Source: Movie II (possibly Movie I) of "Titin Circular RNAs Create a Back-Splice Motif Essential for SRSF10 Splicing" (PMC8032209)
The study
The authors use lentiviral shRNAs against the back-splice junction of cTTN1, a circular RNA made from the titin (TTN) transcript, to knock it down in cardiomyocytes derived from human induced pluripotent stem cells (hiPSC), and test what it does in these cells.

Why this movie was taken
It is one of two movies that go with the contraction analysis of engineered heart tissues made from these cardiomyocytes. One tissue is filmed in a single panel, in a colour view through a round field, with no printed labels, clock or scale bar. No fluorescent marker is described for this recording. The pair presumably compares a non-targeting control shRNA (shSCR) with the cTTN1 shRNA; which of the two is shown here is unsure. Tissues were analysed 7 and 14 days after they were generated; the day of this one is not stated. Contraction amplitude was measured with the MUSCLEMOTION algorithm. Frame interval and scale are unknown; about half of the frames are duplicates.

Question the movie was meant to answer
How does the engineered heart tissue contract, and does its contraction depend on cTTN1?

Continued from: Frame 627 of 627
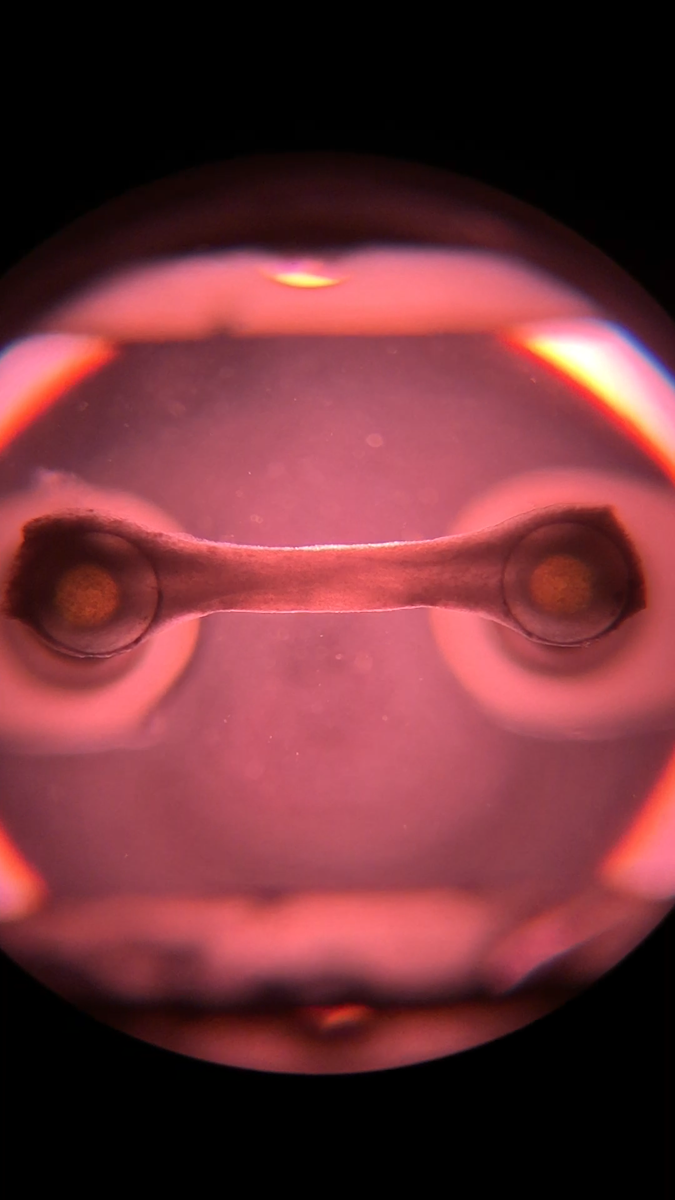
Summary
The engineered heart muscle beats regularly. hiPSC cardiomyocytes have formed a compacted band whose cuffs grip two posts. It twitches 12 times, with peaks near frames 19, 69, 125, 177, 233, 287, 337, 391, 449, 501, 555 and 611. Each twitch pulls both posts inward by similar amounts, about 1.2% of their spacing in total, while the chamber edge stays still. It rises and falls in about 10 frames each, lasts about 13 frames at half height, and is followed by rest at the same length. The waist does most of the work: it shortens by about 2% and thickens by about 1%, and the cuffs ride along with the posts. Calcium-activated myosin in coupled cells probably drives each pull; calcium removal and post recoil then restore length. Most of the frames the notes compared fell between beats; frame 115 caught the start of the third. The small sideways shift in the last frames is movement of the whole view.

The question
How the tissue contracts is answered: rhythmically, with small pulls that differ in height by only about 1% and with full return to rest. Beats per second and force are unknown, because frame interval and post stiffness are not given.

Dependence on cTTN1 is not settled. The paper's other tissue movie shows a clear contrast: ten beats that bring its posts together by about 6% of their spacing, roughly five times more, with each twitch lasting about twice as many frames and a slower, less even rhythm. If the posts are alike, this tissue pulls far more weakly, despite a waist no thinner in the image. That would fit a contraction defect if this is the knockdown, but neither movie is labelled, and one tissue per group cannot exclude differences in cell number, age or casting. Amplitudes from several tissues of known identity, on the same day, are needed.

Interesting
1. The beats are about 50–58 frames apart, with a scatter near 5% and none dropped. I am fairly confident this exceeds the timing error, which makes fixed-rate pacing less likely than a spontaneous pacemaker; hiPSC cardiomyocyte clusters vary by about 3% (PMC6773847). Calcium or voltage imaging, with any stimulator off, would map the origin and spread.

2. Shortening is uneven: one part of the waist shortens more than the rest, while the cuffs hardly shorten. Cell density, alignment or matrix stiffness could differ along the strip. The pattern is clear in projection; its cause is a guess. Sections stained for α-actinin, titin and collagen, compared between waist and cuffs, would test it.

3. The other tissue's twitch lasts longer as well as pulling harder. Longer calcium transients, slower cross-bridge detachment or a larger travel could explain this. I am sure of the difference in frames, but less sure in real time, since equal frame rates are only likely. Simultaneous calcium and force recordings on posts of known stiffness would separate these.

